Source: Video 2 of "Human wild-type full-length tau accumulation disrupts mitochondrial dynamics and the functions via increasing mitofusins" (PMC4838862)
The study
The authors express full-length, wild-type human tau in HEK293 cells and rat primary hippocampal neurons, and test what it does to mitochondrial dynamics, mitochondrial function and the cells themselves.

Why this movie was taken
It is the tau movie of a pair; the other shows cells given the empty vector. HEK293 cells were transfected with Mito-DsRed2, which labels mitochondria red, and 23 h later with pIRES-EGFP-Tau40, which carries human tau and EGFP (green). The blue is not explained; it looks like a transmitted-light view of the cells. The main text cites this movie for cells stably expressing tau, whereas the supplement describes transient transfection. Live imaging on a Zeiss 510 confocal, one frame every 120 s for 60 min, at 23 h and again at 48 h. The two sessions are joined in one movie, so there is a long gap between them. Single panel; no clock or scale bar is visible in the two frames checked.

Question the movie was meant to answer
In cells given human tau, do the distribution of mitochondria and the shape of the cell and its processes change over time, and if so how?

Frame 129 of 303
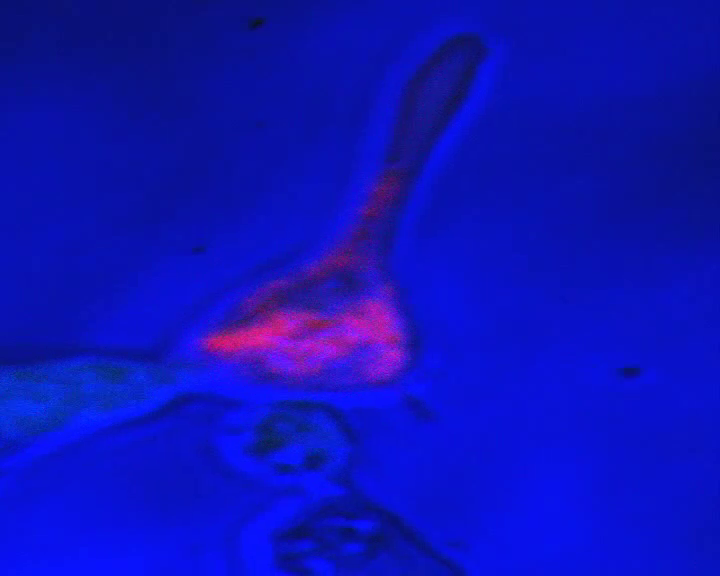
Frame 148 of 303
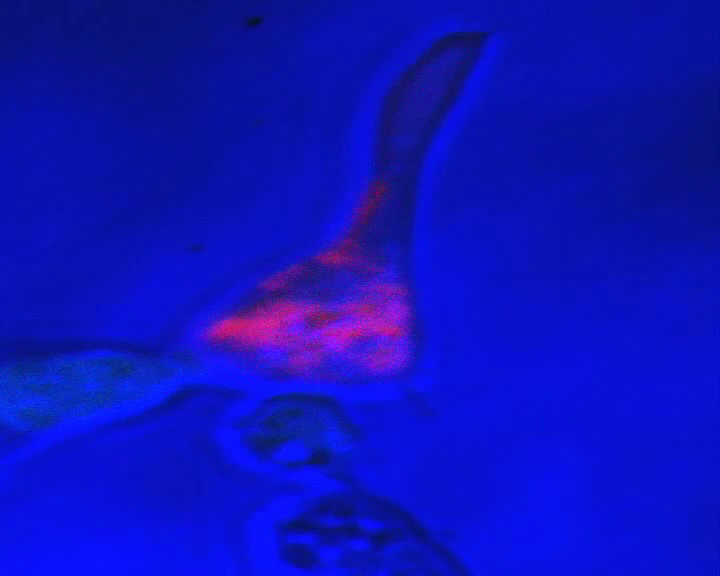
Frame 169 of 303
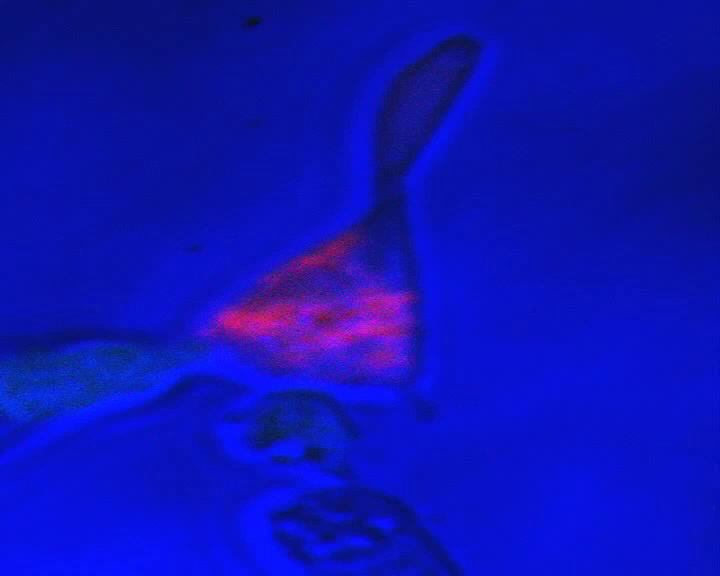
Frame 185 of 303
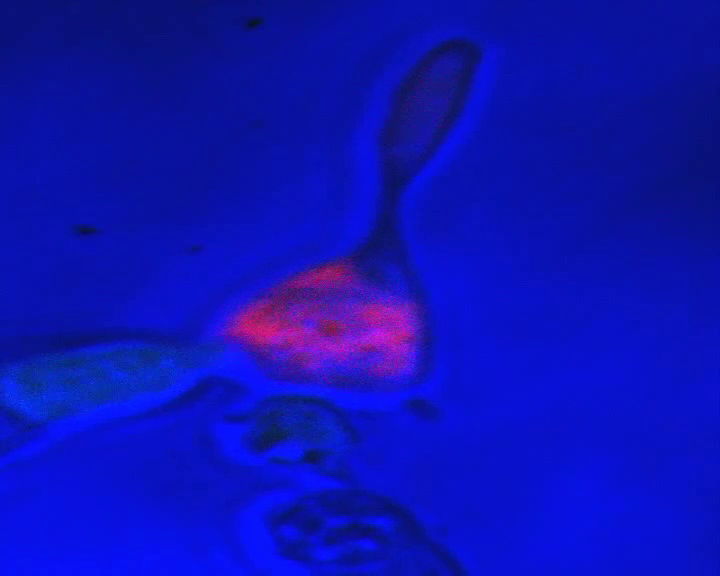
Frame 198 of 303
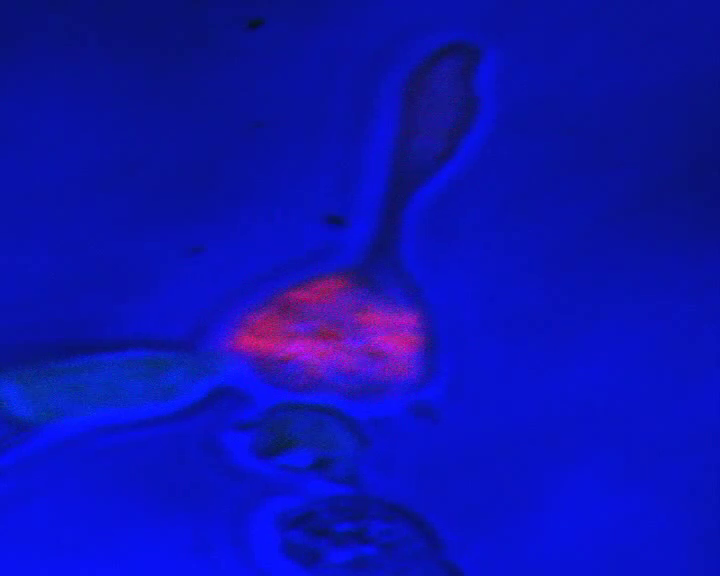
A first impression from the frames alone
The last process mitochondria seem to slide inward as one cohesive strand and become the arc along the body edge. Seen: at 139-156 the remaining Mito-DsRed2 in the neck is a narrow strand along one side, although the neck has widened. Its far end retreats onto the body slope by 164-173. The strand then appears as a strip along the upper edge (182-216) and an arc facing the neighbour (225-242), without obviously dispersing into the body. Inference: the strand may be a fused or tethered mitochondrial bundle on one microtubule bundle, hauled in or swept with the cortex. Independent dynein runs should give scattered, asynchronous organelles. If so, process mitochondria are retained as a peripheral population, which would explain why clearing the process produces no perinuclear cluster. The break at 229 limits tracing of identity, and single organelles are not resolved.

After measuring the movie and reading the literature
Last process mitochondria withdraw together as one strand
In one cell from a tau experiment, the last mitochondria in a long process draw back slowly into the cell body as one continuous strand along one side and pile up on mitochondria already lying at the body's edge.

This is one strand in one cell, and the tests that would settle its mechanism cannot be run on this movie: microtubules are not labelled, process mitochondria are not marked, and sampling is nominally every two minutes.

What is seen: in the middle block (frames 119-228, 36 distinct acquisitions, no replay) the last neck mitochondria form a narrow strand on the neighbour side, with a dark rod at the same place in phase contrast. The tip stands still until about 138. It then moves inward in 16 of 16 steps under all seven settings tried, about 6-7 px each. Peaks inside the strand keep their order, and the phase rod moves with them while distal contents barely move. Red lost from the outer path is regained nearer the body.

The first reader's account needs correcting. The strand shortens against a slow knot; it does not slide rigidly. It does not make the edge arc, because a red rim is already there at 104-118. Later the area under the rim fills with red, so a separate peripheral store is not shown. Conservation is approximate, since path totals vary from about 0.9 to 1.2 of the start.

Cause: the first 30 px of retreat ran while the neck widened and the shoulder moved outward, so neither constriction nor slumping began it. Afterwards tip and shoulder descend together, and lower down the neck began to narrow before the tip came, so shape change may help finish it. I favour collective withdrawal of linked material (about 50%). Separate motor runs with pauses remain possible. The paper's own mean speed, about 0.26 um/s, is far faster than this tip, but my speed rests on an assumed scale. Fig. S3a shows a tau cell whose nearly emptied process keeps its microtubules, against withdrawal of the whole array.

Tau's role is untested. The bright EGFP cell is the neighbour; the red cell's green is weak. The single vector cell shows puncta without withdrawal, but its process does not retract and its movie is partly replayed.

The paper reports perinuclear accumulation, faster movement and process retraction, and Figs 3f and S3a show similar end states, without a withdrawing strand. The nearest work I opened, PMC5544698, shows bulk retraction of docked mitochondria in drug-treated axons. What may be new is one-sided withdrawal past stationary distal contents while the neck still widens: a new, unreplicated case of a known kind.

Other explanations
(1) Passive sweep of edge mitochondria by body rounding, 20% as the whole cause. For: tip and shoulder descend together from 157. Against: the first 30 px ran opposite to the shoulder.
(2) Many separate dynein runs blurred by 2-min sampling and low resolution, 18%. For: Fig. S1 reports more moving mitochondria in tau cells, and microtubules persist in Fig. S3a. Against: Fig. S1 speed is about 0.26 um/s, tens of times faster than this tip; steady steps, no stragglers, order kept. Pauses between runs could still give slow net movement.
(3) One long or fused mitochondrion shortening, 9%. For: the paper reports elongation and faster fusion; PMC6013701 shows rods shorten in retrograde runs. Against: several peaks; fusion untestable.
(4) Fading, focus or display, under 3%: outer loss is matched by inner gain, and phase contrast shows the rod independently.
(5) Squeezing by constriction as the start, under 5%: at y=180, 195 and 210 narrowing came at or after tip passage. At y=225 it began before the tip arrived (92 at 160, 81 at 166; tip at 169), so a later contribution is possible.

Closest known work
Nearest: PMC5544698 (opened). Nocodazole makes chick axons retract, with docked mitochondria of the distal axon moving back in bulk; bulk translocation is defined as slow coherent movement of microtubules, organelles and phase-dense material. Same: slow coherent movement of mitochondria and phase-dense material. Differs: neurons and a drug; there the axon end retracts, here distal contents stay. Left as new: one-sided withdrawal past stationary distal contents, starting while the neck widens, in a HEK293 cell (n = 1).
PMC9635824 (opened): microtubules flow to the soma at 0.53 um/min, also without retraction. Differs: young neurites; no mitochondrial result in passages read.
PMC6013701 (opened): single rods shorten in retrograde runs. Differs: single organelles, seconds.
PMC9561864 (opened): wild-type tau did not change mitochondrial transport in neurons; no strand in the passage read.
PMC7759381 (abstract only): organelles and microtubules co-move in egg cytoplasm.

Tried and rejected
Connected-threshold tips, a geodesic kymograph and a row-maximum tip followed dim distal-process signal, and gave way to a fixed drift-corrected path. Distal red cross-correlation (median -9) is not interpreted because there is almost no signal there; this leaves only phase texture for distal stillness. Path totals after about 181 are not used because the soma leaves the path. Tau status: the red cell's green is weak (about 25 on mitochondria, 21 in dim areas; background 17.5, neighbour 40-53), so tau expression in it is not established. My first claim that the neck narrows only during or after tip passage was too strong (y=225) and is withdrawn.

